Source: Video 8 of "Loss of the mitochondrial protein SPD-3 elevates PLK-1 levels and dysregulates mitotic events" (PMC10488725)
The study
The authors examine early Caenorhabditis elegans embryos carrying spd-3(oj35), a temperature-sensitive, maternal-effect point mutation in SPD-3, a protein that localises to mitochondria. They film the first mitotic division with various fluorescent markers and compare mutants with controls.

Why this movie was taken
It follows Polo-like kinase 1 (PLK-1), a mitotic kinase, tagged with GFP, in living one-cell embryos that contain a maternal and a paternal pronucleus. Left panel: wild type (WT). Right panel: spd-3(oj35). PLK-1::GFP is the only marker; it is shown in inverted grey, so darker means more signal. Each frame is a maximum projection of 31 confocal planes 0.5 µm apart, taken every 10 s. The printed clock (min:s) runs from -04:00 to 01:00; in the matching figure, time zero is anaphase onset. Worms were kept at 25 °C for 4 h before dissection and embryos filmed at room temperature. Scale bar 10 µm. The file repeats frames: about 31 are distinct.

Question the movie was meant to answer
Where is PLK-1 in the embryo over time during the first mitosis, how strong is its signal, and does either differ between wild type and spd-3(oj35)?

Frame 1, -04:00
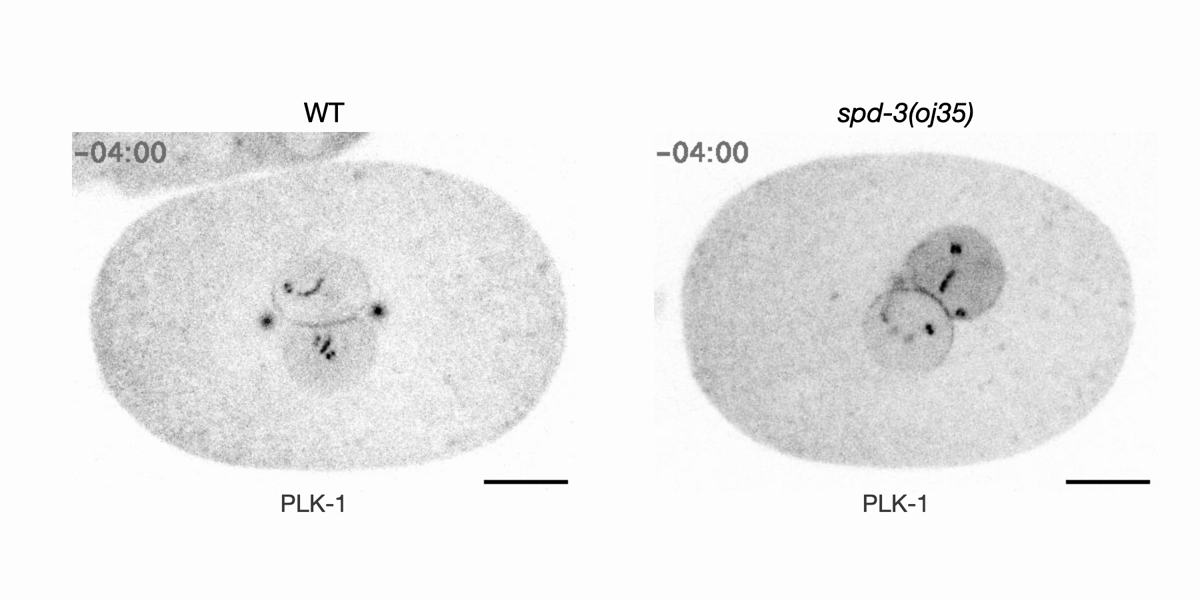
Each one-cell embryo is in mitotic prophase, with its maternal and paternal pronuclei pressed together but still enclosed by separate envelopes. PLK-1 normally acts at several sites at once: it promotes centrosome maturation, works at kinetochores on the condensing chromosomes, and is recruited to nuclear pores, where it helps dismantle the pores and lamina. Local breakdown between the pronuclei then lets both chromosome sets join one spindle. The experiment asks whether the mitochondrial protein SPD-3 affects where and how strongly PLK-1 accumulates.

In wild type, the pronuclei have met near the cell centre, and two PLK-1-rich centrosomes flank their junction along the embryo's long axis, as expected after centration and rotation. PLK-1 also marks the condensed chromosomes and the envelopes where the pronuclei touch, with modest, roughly similar nucleoplasmic signal in both.

In spd-3(oj35), the pronuclei are in contact but sit off-centre. One holds much more nucleoplasmic PLK-1 than the other; the marker alone does not say which is maternal. PLK-1 again lines their interface and chromosomes, but no matching pair of bright centrosomes is evident. A diffuse patch beside the junction may be one, so recruitment could be weak or delayed. Tilted or incompletely rotated centrosomes are another possibility.

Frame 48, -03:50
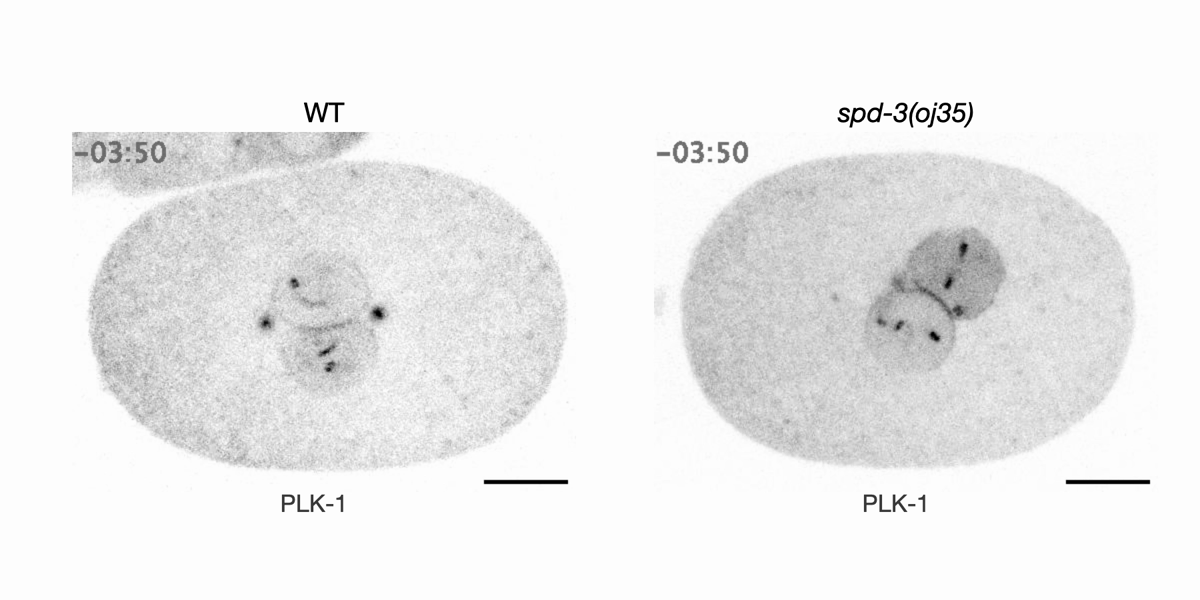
Both embryos remain in prophase, and their pronuclei are still separate compartments. In spd-3(oj35), the PLK-1-rich nucleoplasm still stops sharply at the border with its paler partner, so the envelopes between them have not opened enough for the contents to mix. PLK-1 still lines the interface in both embryos, consistent with its known recruitment to nuclear pores before local breakdown.

The visible change is on the chromosomes. In the mutant's paler pronucleus, a faint, curved series of PLK-1 marks now appears as a few compact bodies, and the elongated body in its partner looks shorter. Wild-type chromosomes also shift. Condensation probably continues, but chromosomes turning within the nucleus could look the same in projection.

Wild-type centrosomes hold their strong PLK-1 signal at both ends of the junction. The mutant keeps its weak patch at one end; a compact spot at the other could be the second centrosome or a chromosome. The mutant pronuclei show no clear centration or rotation.

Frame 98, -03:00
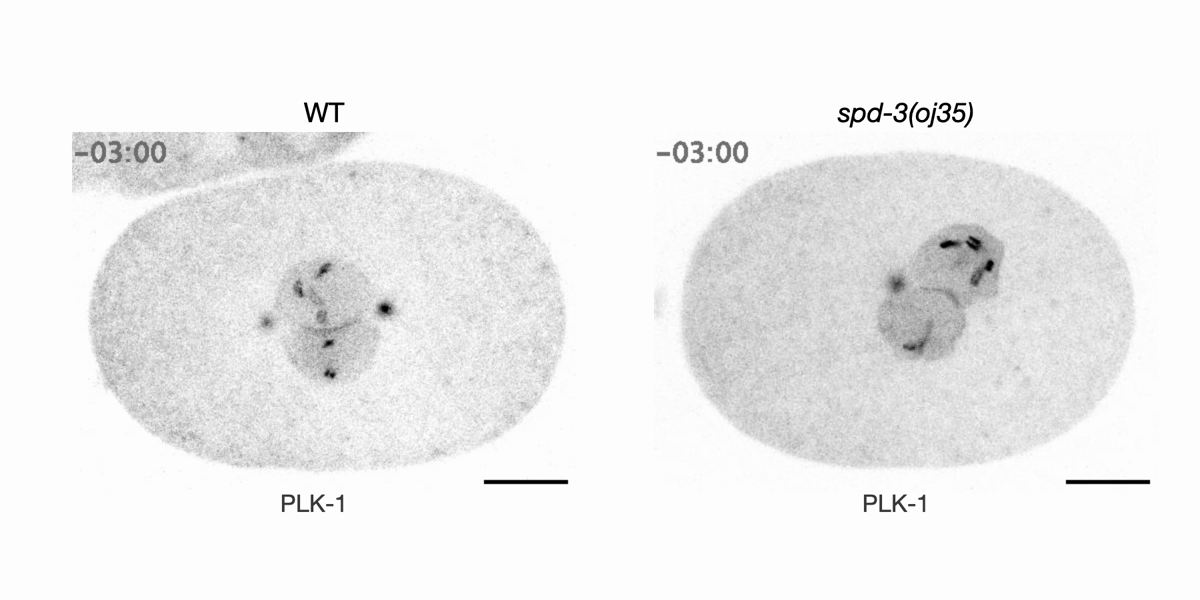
In spd-3(oj35), the paler pronucleus catches up with its partner in nuclear PLK-1. Its nucleoplasm climbs from about 1.8 to 2.4 times the cytoplasmic level, while the PLK-1-rich pronucleus stays near 2.5 times and only dims along with the rest of the cell, probably by bleaching. Both wild-type pronuclei also gain PLK-1 (about 1.9 to 2.5 and 2.2 to 2.9 times), so the rich mutant pronucleus may simply have been ahead, either in mitotic timing or through faster import. From -03:20 its outline turns angular on the side away from the junction, while its partner stays round. Envelope deformation marks the start of breakdown in this embryo (PMC7544505), so the two probably break down out of step. The interface, though fainter, still separates them, so mixing is not shown.

PLK-1 now marks paired parallel lines on several mutant chromosomes, as expected for kinetochores along both sister chromatids of holocentric chromosomes. The compact spot at the junction resolved into such a pair, so it was a chromosome, not a centrosome. The diffuse patch has sharpened into one centrosome; its partner remains unseen, perhaps outside the imaged depth.

Wild-type pronuclei stay round and centred, with a clear interface. One centrosome has faded, possibly by moving in depth.

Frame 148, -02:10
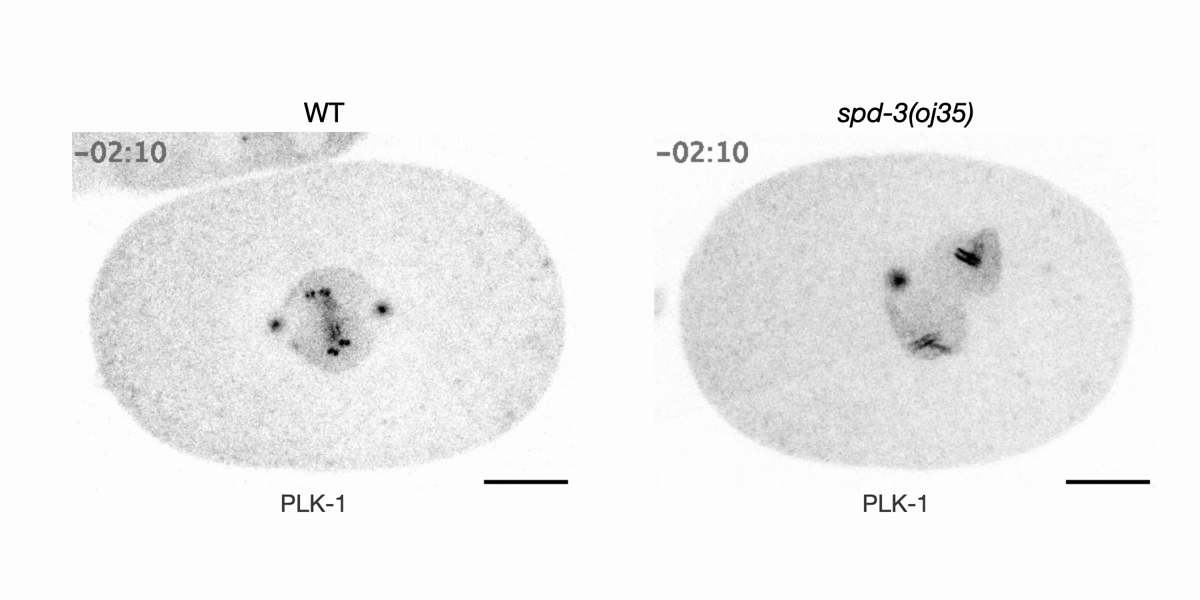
Both embryos now lose the dense PLK-1 line between their pronuclei, but only wild type brings its chromosome sets together. In wild type, the interface fades after -02:50 and is gone by about -02:30, as PLK-1-bearing chromosomes from both sides gather into one column across the axis between the centrosomes. This is prometaphase congression, presumably driven by microtubules entering through the opened envelopes. The faded centrosome has recovered its signal.

In spd-3(oj35), the dense arc has gone by -02:40, yet the initially paler pronucleus keeps a faint rim and a sharp, rounded border, including on the side facing its partner at -02:30. The once PLK-1-rich pronucleus has meanwhile shrunk to a wedge around its chromosomes, so the two envelopes come down out of step. The visible centrosome darkens, so PLK-1 can still accumulate there. The chromosomes stay as two groups about 9-10 µm apart on the far sides of the former pronuclei, each with some nucleoplasmic PLK-1 around it. Paired chromosome lines stay strong, so missing kinetochore PLK-1 is an unlikely cause of the gap. Poor spindle geometry or the lingering envelope could each keep the groups apart, and this marker cannot separate them. A second centrosome stacked in depth could be hidden by projection.

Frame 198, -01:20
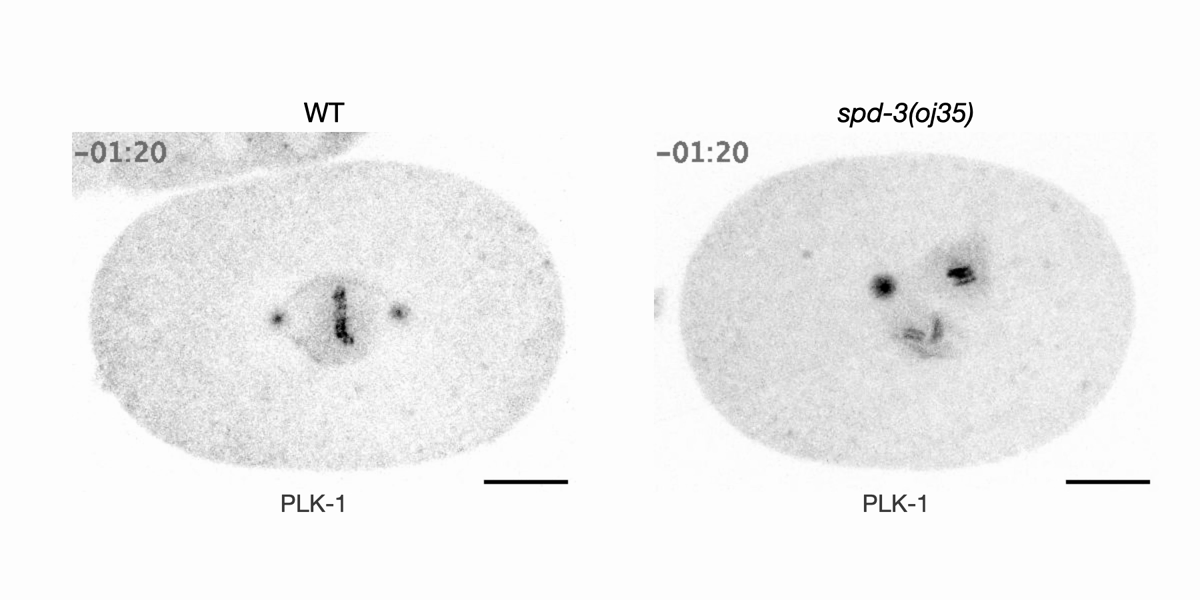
Wild type moves from congression to a metaphase-like arrangement. PLK-1-marked chromosomes straighten from a bent column into a tight plate, resolved in places as two parallel rows, as expected when sister kinetochores face opposite poles. The poles separate from about 12.9 to 14.4 µm, and nearly all of that comes from one: it moves about 2 µm outward along the long axis while the other stays put. That suggests unequal pulling, as known for posterior spindle displacement in this embryo. Diffuse PLK-1 still fills a sharply bounded, shrinking space around the plate, with darker rims at its edge. It is probably the old nuclear space inside envelope remnants, where PLK-1 is known to accumulate (PMC7544505).

In spd-3(oj35), the visible centrosome gains PLK-1 and enlarges. Weak recruitment therefore no longer explains its early faintness, but delay and movement in depth both could. The chromosome bars keep turning, and the two groups draw closer, from about 9 to 7 µm, suggesting microtubules are acting on them, yet no common plate forms and no second pole appears. A strongly tilted spindle remains possible. Diffuse PLK-1 around both groups becomes fainter, consistent with further loss of the nuclear remnants, though a curved border still bounds the group in the initially paler pronucleus. PLK-1 on that group also drops at -01:20, but a single time point cannot distinguish release from reorientation.

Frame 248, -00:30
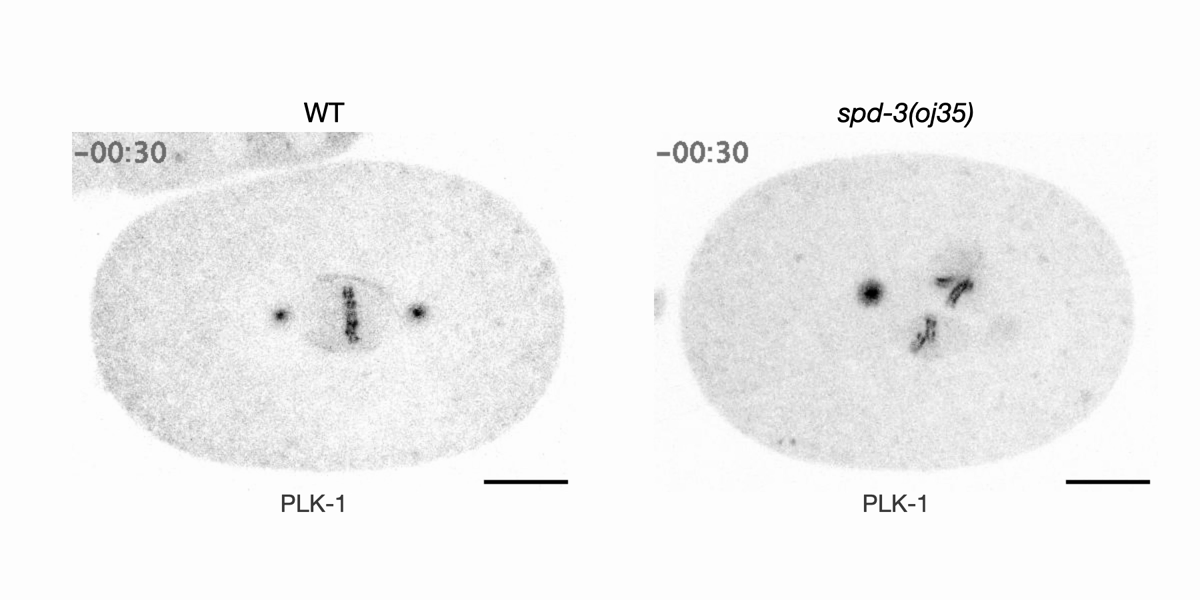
Wild type holds metaphase, while the spd-3(oj35) chromosomes begin to line up as though a second spindle pole is acting on them. In wild type, the plate keeps its two PLK-1 rows and the poles separate further, to about 16.3 µm. Again one pole does almost all the moving, and the plate shifts with it, so the whole spindle is probably being displaced toward the posterior. Diffuse PLK-1 around the plate fades, leaving faint curved rims flanking the spindle, probably remnants of nuclear envelope.

In the mutant, the chromosome bars swing until most lie across the line running away from the bright centrosome, and the gap between the two groups narrows to about 2.7 µm. A faint, diffuse PLK-1 patch shows beyond the chromosomes, opposite that centrosome, first hinted at around -00:50. It is probably the missing centrosome coming into the imaged depth, which would favour a tilted bipolar spindle over a single pole, though it needs confirming.

PLK-1 on the dimmed chromosome group stays low until about -00:50 and then partly recovers, so reorientation or depth explains that dip better than lasting release. This group's nuclear remnant keeps its curved border until about -00:50, before fading.

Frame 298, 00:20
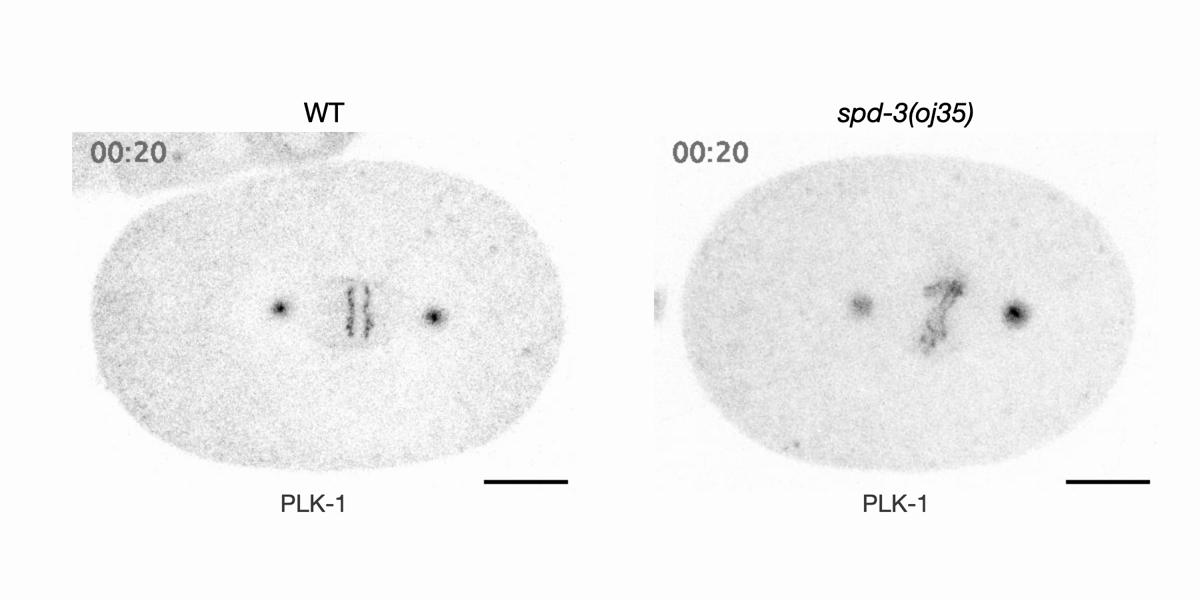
Wild type enters anaphase, while spd-3(oj35) reveals a second spindle pole. In wild type, the two PLK-1 rows stay closely paired through 00:00, begin separating at 00:10 and are about 2 µm apart by 00:20, as sister chromatids move poleward, presumably after separase cleaves cohesin. The poles reach about 18.4 µm apart, and the same one still does the moving, consistent with unequal cortical pulling. Faint envelope remnants still flank the spindle.

In the mutant, the patch beyond the chromosomes becomes a distinct centrosome at -00:10 and darkens through 00:20, while the first pole loses about half its signal within one 10 s step at 00:00. Such a fast exchange fits a bipolar spindle tilting through the imaged depth better than both poles changing their PLK-1 content. Depth could therefore also explain why the first centrosome looked faint at the start.

The two chromosome groups now nearly meet in a bent, oblique array between the poles. The paired lines bow apart in the lower group from 00:10, and by 00:20 the opening reaches the near end of the upper group, probably the start of anaphase. Chromosomal PLK-1 falls by about a third since -00:30 in both embryos, more than the surrounding cytoplasm does, so this loss is not special to the mutant.

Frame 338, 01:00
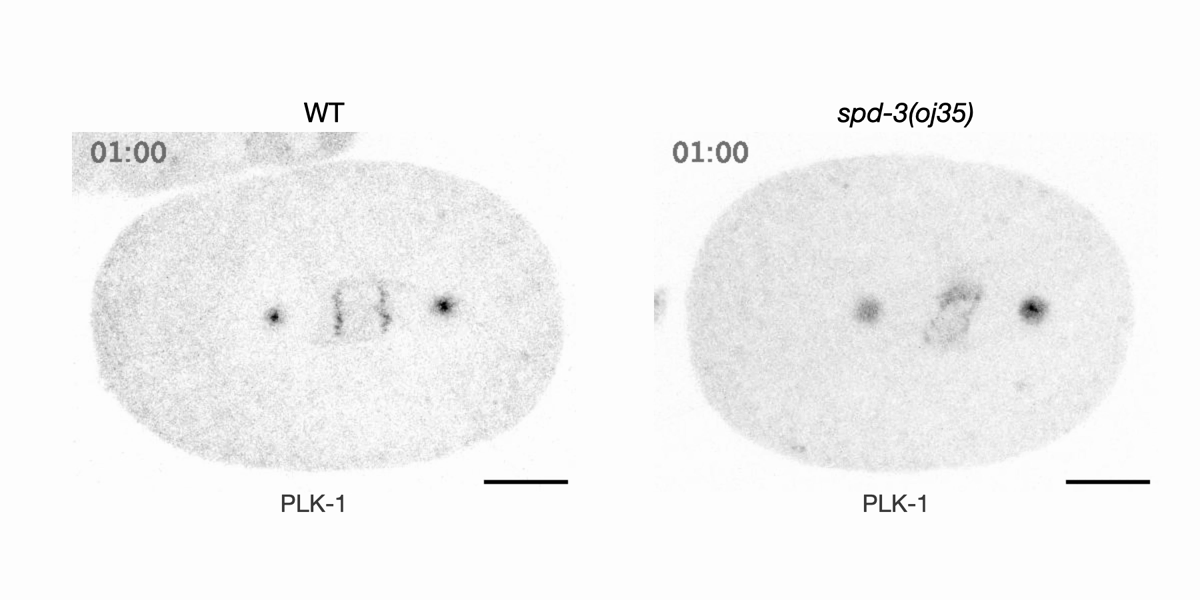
Both embryos are now in anaphase, but only wild type separates its chromosomes as two complete, parallel sets. In wild type, the gap between PLK-1-marked rows grows steadily from about 2 to 5.4 µm, while the poles separate by only about 1.4 µm. The rest, about 2 µm, comes from the rows nearing their poles by roughly 0.7 and 1.2 µm, although spindle tilt limits this measurement. Chromosome-to-pole shortening of this kind has been reported in these embryos (PMC12621997), and a lengthening central spindle could push the rows the same way.

In spd-3(oj35), the earlier loosening proves to be anaphase: the lower group opens into two dotted rows by 00:40, roughly 3-3.5 µm apart, and they spread to almost 4 µm by 01:00. The chromosome of the upper group that lay across the spindle opens with them, so the gap now runs into that group. Only a cap at its far end, lying more nearly along the spindle axis, stays compact, so its sisters lag, mis-segregate or separate along the viewing axis. Both poles persist and move slightly apart, confirming a bipolar spindle. Chromosomal PLK-1 keeps fading in both embryos, which fits release at mitotic exit, though depth may add to it in the mutant. The mutant retains PLK-1 targeting; the clearest defect is in pronuclear and spindle arrangement.

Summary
In the one-cell embryo, PLK-1 acts at centrosomes, nuclear pores and kinetochores, helping two pronuclei dismantle their envelopes and share one spindle.

In wild type, PLK-1 marked two centrosomes flanking centred pronuclei at -04:00, along with chromosomes and the pronuclear interface. The interface faded after -02:50 and was gone by -02:30, and both chromosome sets had formed one plate by -01:20. One pole then did most of the moving, probably as the spindle shifted toward the posterior. Sister rows began separating at 00:10 and were about 5.4 µm apart at 01:00.

In spd-3(oj35), the pronuclei were off-centre and one held far more nucleoplasmic PLK-1, until the paler one caught up by about -03:20 to -03:00. The rich pronucleus deformed first, from -03:20. The dense interface had gone by -02:40, but a rim lingered around its partner and the chromosomes stayed in two groups, closing from about 10 µm at -02:30 to under 3 µm at -00:30. One centrosome dominated until a second became distinct at -00:10, probably because the spindle was tilted in depth. The groups met late in a bent, oblique array. The chromosomes lying across the spindle opened into two rows, while a cap at the far end stayed compact to 01:00.

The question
The movie answers partly. Location is clear: in both embryos PLK-1 reaches the pronuclear interface, nucleoplasm, chromosomes and centrosomes, so the mutant retains targeting. In both, cytoplasmic PLK-1 is also about 1.5 times higher at the end away from spindle displacement, presumably the known anterior enrichment (PMC7859328), although uneven illumination could add to it. The main difference in distribution is the unequal pronuclear PLK-1 in spd-3(oj35) at -04:00, 2.4 against 1.6 times cytoplasm, where wild type has 1.8 and 2.0. The misplaced centrosomes and divided chromosome groups reflect altered cell and envelope geometry more than lost recruitment. Strength is less certain. Chromosomal PLK-1 fades through anaphase in both embryos, so its faintness at 01:00 is no clear mutant effect. The mutant's visible centrosome gives about twice the wild-type signal around -01:00, but both are clipped at full black. The mutant cytoplasm is also about 1.4 times darker, which display or expression could explain. The stack covers only about 15 µm of depth, so tilt changes apparent brightness. Each genotype is represented by one embryo.

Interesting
First, the mutant's nucleoplasmic imbalance closes because the paler pronucleus gains PLK-1, not because the richer one suddenly loses it. The pronuclei may be out of step in the cell cycle or import PLK-1 at different rates. The same paper's lamin movie fits the first idea: its spd-3(oj35) embryo starts with one pronucleus round and lamin-filled and the other already crumpled. Markers for parental origin and nuclear import, quantified in many embryos, would test this.

Second, the mutant chromosome groups stay apart for about two minutes after the interface fades. Residual envelope could hold them, as the lingering PLK-1 rim and the lamin shell that outlasts its partner in the lamin movie suggest. A misplaced spindle could also capture them separately: in the paper's tubulin movie, a spindle set crosswise has chromosome groups on either side. I would not choose between them. Imaging lamin, membrane and tubulin together in full-depth stacks, then correcting centrosome position or weakening the lamina, would separate these.

Third, the mutant's centrosomal PLK-1 is broader than wild type's. It reaches half height at about 1.2 µm from the centre even when dim and unclipped, against about 0.8 µm for dimmed wild-type poles. Centrosomes also look broader early in the mutant of the paper's γ-tubulin movie. This could reflect enlarged pericentriolar material or altered PLK-1 turnover, but blur remains possible, so confidence is modest. Measuring SPD-5 volume and PLK-1 recovery after photobleaching at matched depths would help.

